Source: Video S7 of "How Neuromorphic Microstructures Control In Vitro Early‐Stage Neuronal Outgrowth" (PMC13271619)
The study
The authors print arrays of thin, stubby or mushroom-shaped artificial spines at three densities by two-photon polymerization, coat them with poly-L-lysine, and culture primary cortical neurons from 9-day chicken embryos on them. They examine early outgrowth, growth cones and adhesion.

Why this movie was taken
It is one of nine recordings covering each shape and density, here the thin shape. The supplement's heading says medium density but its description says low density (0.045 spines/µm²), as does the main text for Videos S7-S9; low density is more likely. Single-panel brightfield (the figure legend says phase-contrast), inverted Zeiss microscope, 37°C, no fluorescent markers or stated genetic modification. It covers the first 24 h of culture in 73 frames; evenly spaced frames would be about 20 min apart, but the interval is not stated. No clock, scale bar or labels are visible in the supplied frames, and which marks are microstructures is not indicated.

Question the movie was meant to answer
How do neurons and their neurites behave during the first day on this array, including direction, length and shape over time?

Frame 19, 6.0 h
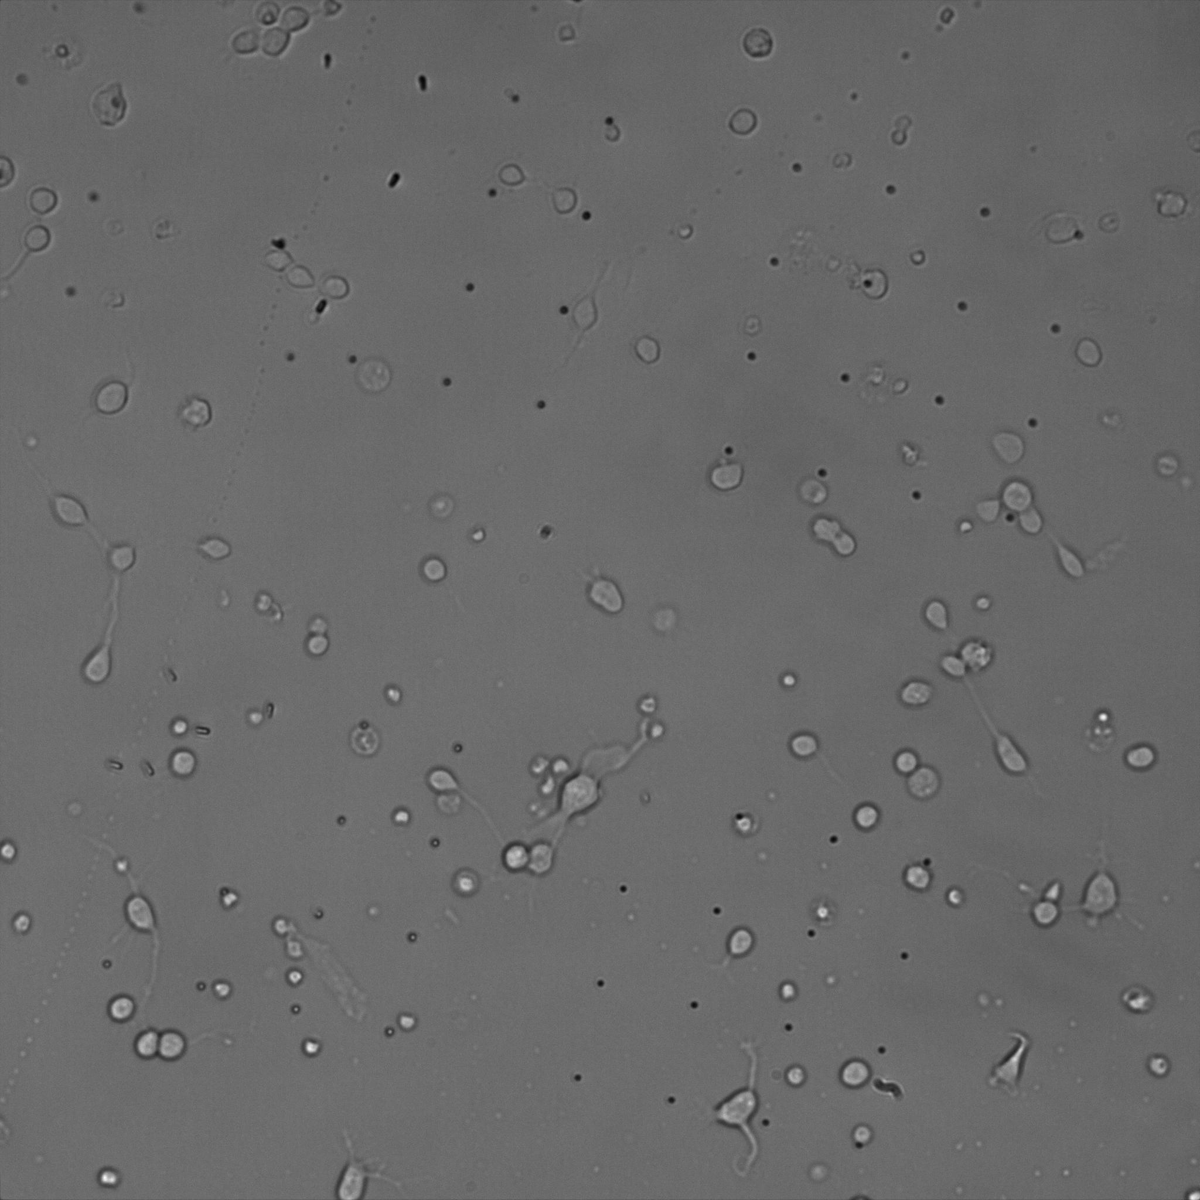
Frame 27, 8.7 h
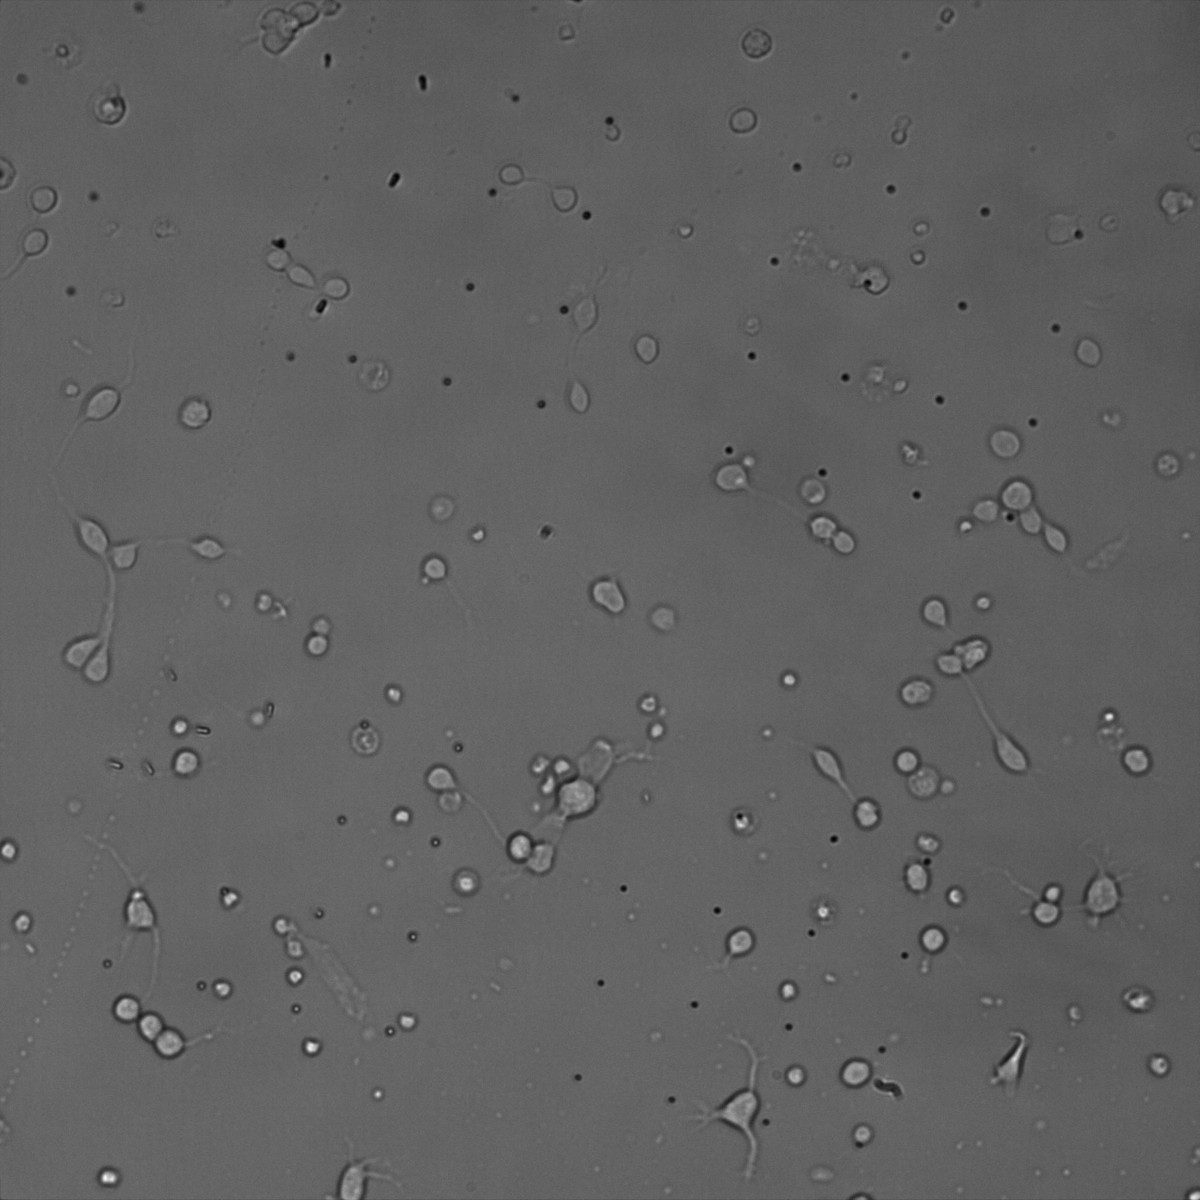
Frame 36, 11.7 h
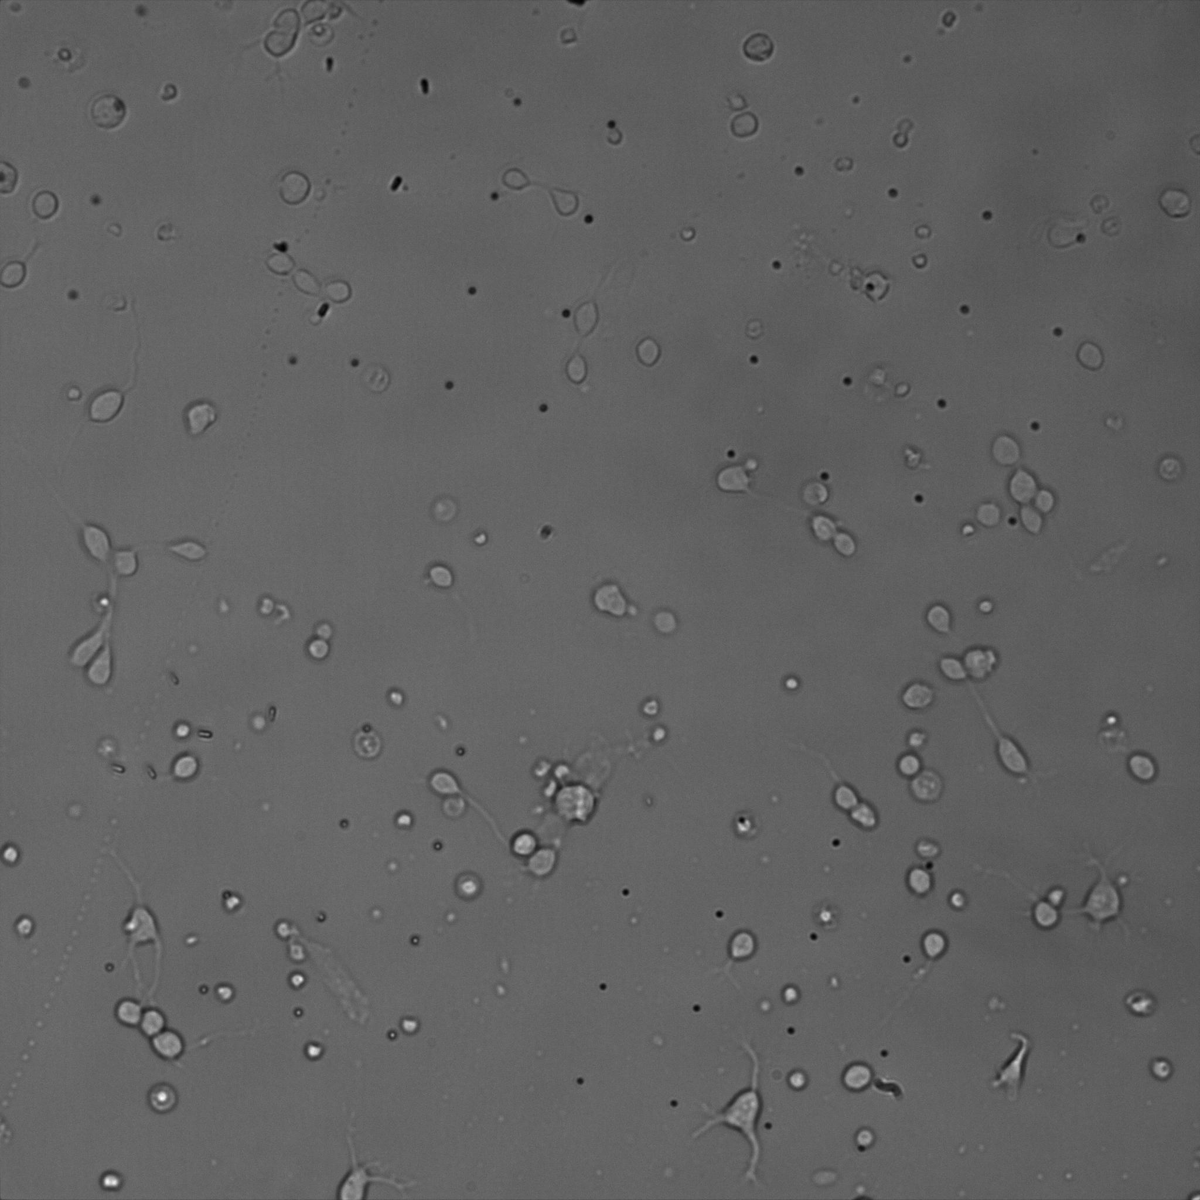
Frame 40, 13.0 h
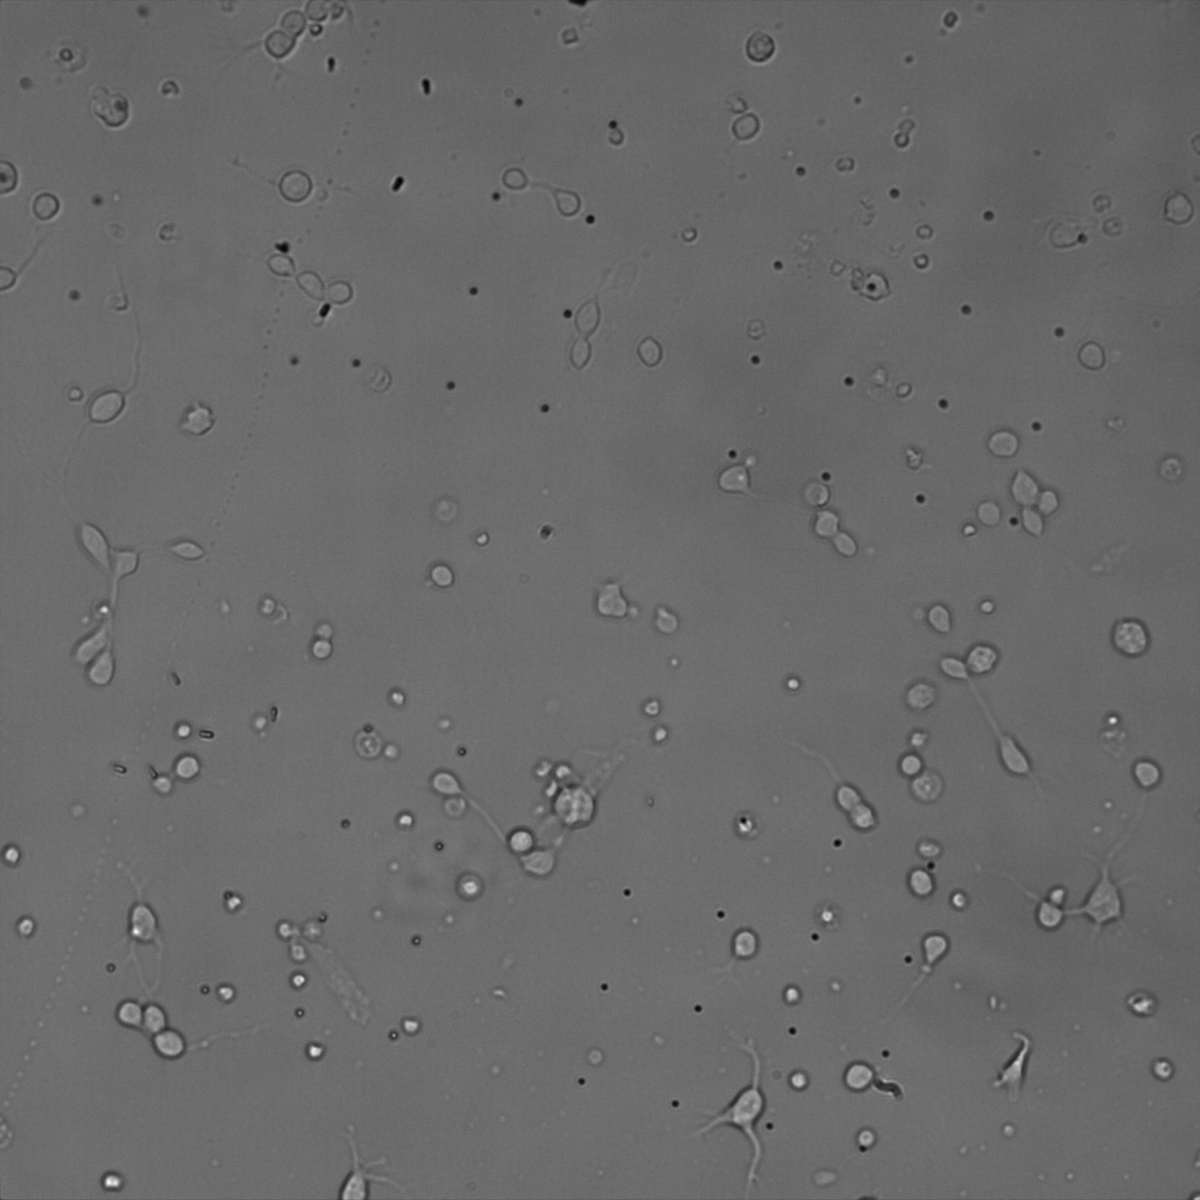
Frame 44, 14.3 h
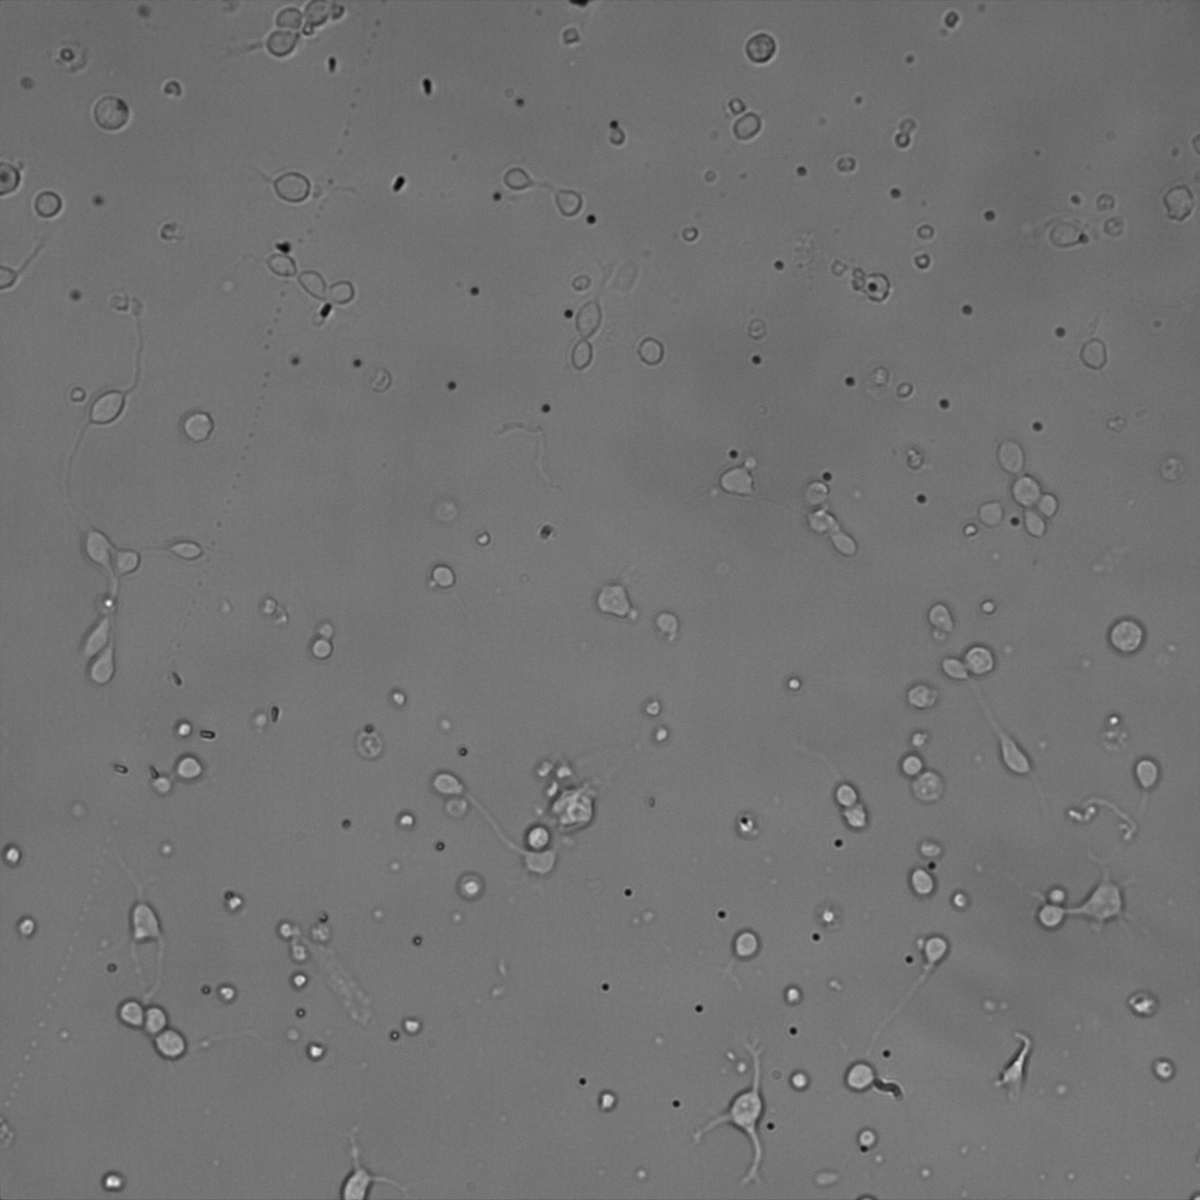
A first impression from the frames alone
Cells that land hours into the recording often polarise quickly while many early residents stay round all day. Seen: cells keep settling during the movie (about 6 h at the right edge, 7.3 h upper centre, 8 h lower right, about 20 h lower left). Several soon elongate or form neurites: the lower-right arrival reaches a cell by 14.3 h, and the lower-left one has processes by 22 h and is a spindle by 24 h. Many cells present at 0 h never visibly polarise. Inference: residents may condition the medium or coat, floating cells may have had time to recover, or residents may include many damaged cells. Two later arrivals (the large granular one and one at the bottom) stay round, and active cells are easier to notice. Mixed landing times would also distort any population neurite length plotted against culture time.

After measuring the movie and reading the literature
Late-landing neurons not shown to sprout better
Nine cells landed hours into the recording and seven grew processes, but this did not differ clearly from the 31 of 57 earlier cells that did so, 17 of which had already sprouted when filming began.

Neurons do not all reach the dish floor at once. In this recording of chick cortical cells on sparse thin posts, nine whole cells settle between about 5.7 and 20.3 h. Each appears as a sharp body within one frame while focus and position are steady, so these are real landings.

What could not be tested comes first. Nobody filmed the residents landing, viability has no marker, and one partly unblinded rater did the scoring. Causes such as conditioned medium or contact are therefore untested.

Seven of nine arrivals polarise. The quickest lands at 20.3 h and has a process about 40 minutes later; the upper-centre cell takes about an hour; the lower-right cell takes nearly four and reaches its neighbour by about 15 h. Two stay round. That half of the observation holds.

Of 57 whole-cell residents, 26 never polarise, as the reader noticed. But 17 already carry processes in the first frame. Counting them, 31 of 57 residents polarise against 7 of 9 arrivals (p=0.28); within 11 frames it is 26 of 57 against 5 of 9 (p=0.72). A difference appears only against the residents still unpolarised at frame 1: 14 of 40 ever (p=0.028), 10 of 40 within 23 frames (p=0.012), and it survives removal of dead-looking cells. I read this as selection, since that pool has lost its quick members, while each arrival is followed from landing.

Three results go against that reading. Nine arrivals cannot show equality, and 78% against 54% still favours them. A simulation of earlier settling predicted about 8 residents polarised at frame 1, not 17, and an at-risk fraction of 0.47, not 0.35. And among the seven arrivals that polarise, later ones do so faster (rank correlation about -0.8 by hand). That trend falls to about -0.1 once the two late non-polarisers are included, and late landers can be seen polarising only if quick. A modest real effect remains possible.

Late landing occurs in all four other movies opened, and arrivals there are mixed, some sprouting within two frames, others round for hours. Residents were not scored there.

One side result concerns one pair of videos: the right edge of S4 and the left edge of S7 show the same cells at the same frames (correlation 0.90 at one fixed offset, twelve hours apart). This medium and low density thin pair is therefore overlapping fields of one culture.

The source passages and figures read do not discuss landing times; the supplement's pictures were not viewed. Sprouting within hours of plating is known, as in Micholt 2013. Interest is low.

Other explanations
1. Residents include more damaged or non-neuronal cells. For: seven of 57 look granular, lysing or dead. Against: excluding them leaves 19/50 never polarising and p=0.24; untestable without a marker. About 50% as a contributor, 15% as the main cause.
2. Medium or coating conditioned by residents speeds later cells. For: the last arrival (20.3 h) is the fastest (2 frames), and latency falls with landing time among seven polarising arrivals (about -0.8). Against: the 12.7 h and 16.3 h arrivals never polarise (about -0.1 over nine); arrivals in S8 and S9 are mixed. Needs conditioned against fresh medium; not testable here. About 8%.
3. Contact with existing neurites prompts polarisation. For: left-hub, trio and upper-centre arrivals lie beside neurites or cells, as do two quick ones in S9. Against: lower-right and right-edge cells landed in open ground and polarised. Matched comparison not run. About 30% as a contributor.
4. Cells coming into focus or migrating in. Against: full-contrast soma within one frame, stable focus. Under 3%.
5. Longer suspension lets surface proteins recover after trypsin; Micholt 2013 rested cells 2 h for this reason. Untestable here. About 10% as a contributor.

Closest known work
PMC3681759 (Micholt 2013), passages opened: mouse hippocampal neurons on pillars; filopodia shortly after plating, minor neurites some hours later, axon at about 12 h; cells rested 2 h in suspension. Same: round cells sprouting within hours on micropillars. Differs: no late-versus-early landers, and mouse. What is left: a description of nine late landings in one chick culture, with no demonstrated advantage. PMC13271619 (source), passages opened: same data, no landing-time analysis found. PMC8143016, PMC4389351 and PMC10913830 were seen only as search results. Six searches, mostly off topic, gave no paper comparing late and early landers; that is weak evidence of absence.

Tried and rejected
Focus change or drift as the cause of landings: rejected. Calling arrivals by automatic diameter alone was too noisy, so strips were read by eye. A check failed before giving numbers and was rerun; a check was an empty test. S4 as an independent repeat: rejected. My earlier draft said latency had no clear order with landing time; that was wrong for the seven polarising arrivals and is corrected. Not run: blind second rater, resident scoring in other movies, proper survival analysis, matched test of contact; no calls remain.

